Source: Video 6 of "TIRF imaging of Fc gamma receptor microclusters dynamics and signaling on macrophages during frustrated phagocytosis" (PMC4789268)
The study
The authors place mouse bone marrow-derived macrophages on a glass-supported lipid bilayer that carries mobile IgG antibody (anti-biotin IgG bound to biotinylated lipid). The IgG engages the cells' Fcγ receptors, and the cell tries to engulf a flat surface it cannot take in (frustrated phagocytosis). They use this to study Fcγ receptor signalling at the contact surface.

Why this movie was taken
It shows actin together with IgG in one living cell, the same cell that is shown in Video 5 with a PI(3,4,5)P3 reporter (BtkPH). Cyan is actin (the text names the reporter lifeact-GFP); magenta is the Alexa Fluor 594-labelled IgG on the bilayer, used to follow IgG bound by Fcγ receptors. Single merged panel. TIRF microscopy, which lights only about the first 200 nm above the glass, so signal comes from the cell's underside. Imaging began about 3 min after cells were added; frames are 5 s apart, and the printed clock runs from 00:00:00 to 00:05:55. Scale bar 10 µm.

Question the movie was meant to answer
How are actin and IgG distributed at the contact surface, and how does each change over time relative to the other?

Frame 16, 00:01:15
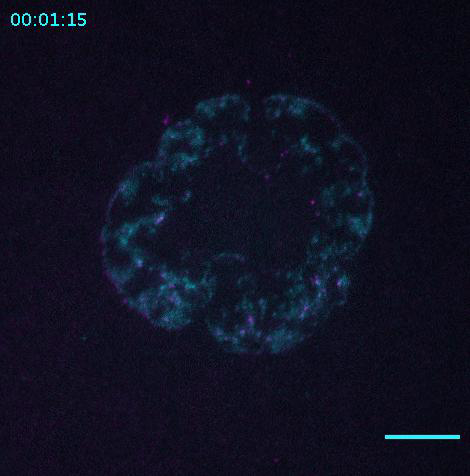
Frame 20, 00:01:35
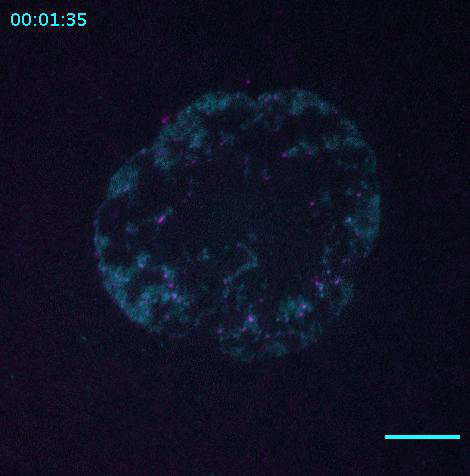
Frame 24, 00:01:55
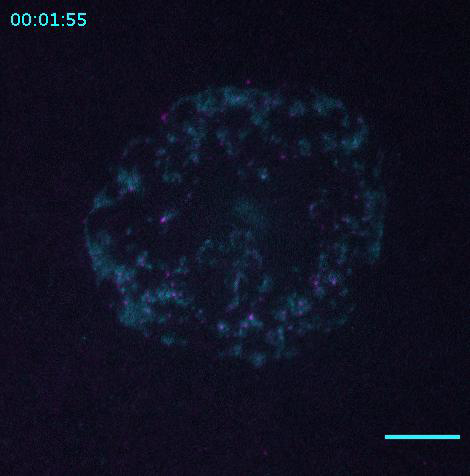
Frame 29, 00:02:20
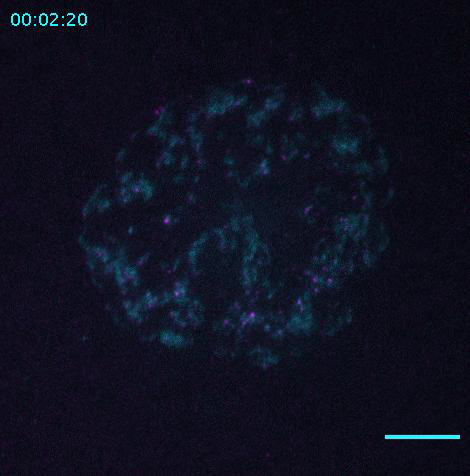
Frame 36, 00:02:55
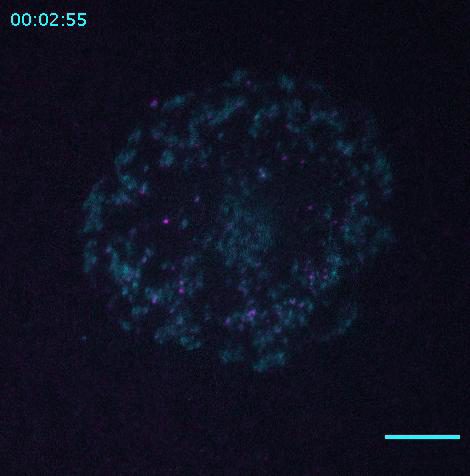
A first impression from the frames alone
A slow IgG cluster repeatedly carries actin on its centreward side, like an anchored actin source. The short actin tail or punctum beside this focus lies toward the cell centre or upper inner side in separate episodes (about 01:20-01:55, 02:30-02:40, 04:40-05:15), although the IgG barely moves. Earlier notes record one punctum drifting about 1 µm centreward. Repeated assembly at a receptor cluster, with new actin carried off by retrograde flow while the cluster slips, would produce this one-sided tail. A fixed channel offset is unlikely to be the whole cause, because another left-flank focus has its actin on the outer side at about 04:30-04:45. The nucleation mechanism is inferred.

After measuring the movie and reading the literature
One receptor cluster sometimes has inward-side actin-channel signal
In one macrophage, one slow antibody-receptor cluster twice had a patch of "actin" signal on its inner side, but other clusters show no such rule, only one of five tracked patches moved away from it, and nothing shows that the cluster made the actin.

What speaks against the idea comes first. Of five tracked actin-channel puncta that came within 1.3 µm of the cluster, one moved away, three came nearer and one stayed; the one that left was first tracked 1.3 µm out, so its birth at the cluster was not seen. Other clusters in this cell show no inward-sided signal: -0.19 px (95% -1.11 to 0.71) across 25 actin-poor tracks, and only 8 of 17 longer actin-poor tracks, this one included, lean inward. No nucleator marker, inhibitor or second cell is available.

What is seen is narrower. One slow IgG cluster in one macrophage has more signal on its centreward flank in two episodes, frames 25-34 (+10.6 grey levels) and 52-72 (+13.1, then +11.8). In between it has none, and before frame 22 the signal is mainly on the outer side, left by the retracting hook. Rotated control positions rarely match the episodes (1.8%, 0% and 5.4%). A 2 px channel shift leaves 3.8, 9.6 and 8.1. All tracks together share a +0.73 px rightward offset; as this cluster lies left of centre, that exaggerates its inward look.

The whole cyan pattern drifts inward at 0.6-1.3 µm/min (all angles). At the cluster's own radius on the left flank it drifts at 0.5-0.8, near the cluster's 0.6, so actin slipping past the cluster is not generally shown, although the single departing punctum moved at about 2.2 µm/min.

Passage alone does not explain everything. In frames 54-58 signal beside the cluster rises while its surroundings do not empty. Assembly would do this, as would membrane moving closer to the glass. I put neighbouring, drifting patches at about 60% and nucleation with shedding at about 15%.

The signal may not be actin alone. Video 5, labelled BtkPH, has the same patches (smoothed correlation 0.93-0.97). GFP and mCitrine overlap spectrally and I found no separation step in the Methods. A persistent residual means the channels are not proven identical.

The source paper already says BtkPH and actin lie near, not on, departed clusters and plots transients at one of them (Fig. 4); Figs 1-3 add a retrograde-actin model but no actin images. Actin foci built at receptor clusters are established in T cells, and Fc-receptor-associated actin puncta in macrophages. What remains new is the direction and timing at one focus: minor, and not evidence of an anchored actin source.

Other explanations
1. Cluster-anchored nucleation with inward shedding (about 15%). For: two episodes at one focus; brightening in frames 54-58 without shell depletion; the one departing punctum is faster (2.2 µm/min) than the focus (0.6). Against: 1 of 5 puncta departs and 3 of 5 approach; the departing one is first tracked 1.3 µm away; local cyan drift at the focus radius on the left flank is 0.5-0.8 µm/min, close to the focus's own speed, so general slip is not shown there (that annulus includes the focus itself; farther out it is 1.1-1.5); no inward bias elsewhere.
2. IgG satellite splitting off with its own signal (about 10%). For: dim red spot at the punctum, frames 28-35. Against: colour not exceptional, 12-49% of signal-matched puncta as red; Videos 5 and 6 share IgG images.
3. Fixed channel offset as whole cause (about 5%). For: common +x offset, which is also centreward here. Against: asymmetry remains after a 2 px shift.
The remaining 10% is unassigned, for example membrane height.
Across all: lifeact-GFP and BtkPH-mCitrine overlap spectrally (established knowledge). Smoothed in-cell correlation of the two movies is 0.93-0.97. Against identity: a residual persists between frames (r 0.57-0.66). So crosstalk is possible, not proven.

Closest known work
Nearest: PMC4789268 (opened, source): actin and BtkPH near but not coincident with clusters, transients at a cluster with steady IgG. New here: only a direction and time course for one focus, 1 cell.
PMC4355629 (passages opened): actin foci form de novo at T-cell receptor clusters via WASP and Arp2/3, with inhibitor tests; same idea, different cell, no inward tail measured.
PMC6425032 (passages opened): macrophage frustrated-phagocytosis actin puncta associated with Fc receptor clusters, Arp3-positive; fixed IgG surface, no offset measured.
PMC10715734 (passages opened): inward-moving actin foci born at the B-cell lamellipodium; supports drifting patches.
PMC6624021 (passages opened): Nck/WASP clutch linking LAT condensates to actin; relevant to slip, no Fc receptor.

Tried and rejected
Satellite splitting: suggestive in a check, not distinguished from signal-matched puncta in checks. Misregistration as whole cause: 2 px shift leaves asymmetry. Rim registration: IgG lies outside the cyan by a median 1-2 px on left/lower-left, 0 on right; mixes biology with shift. Chroma cross-correlation: uninformative. Copied channel (Video 5 green equals Video 6 cyan): not shown. My earlier account named two other strongly inward tracks; a check has three with signal inward in essentially every frame, all left/upper-left, and 8 of 17 actin-poor tracks (focus included) inward on average, i.e. no majority. My earlier passing-only reading is weakened by the ring/shell test.

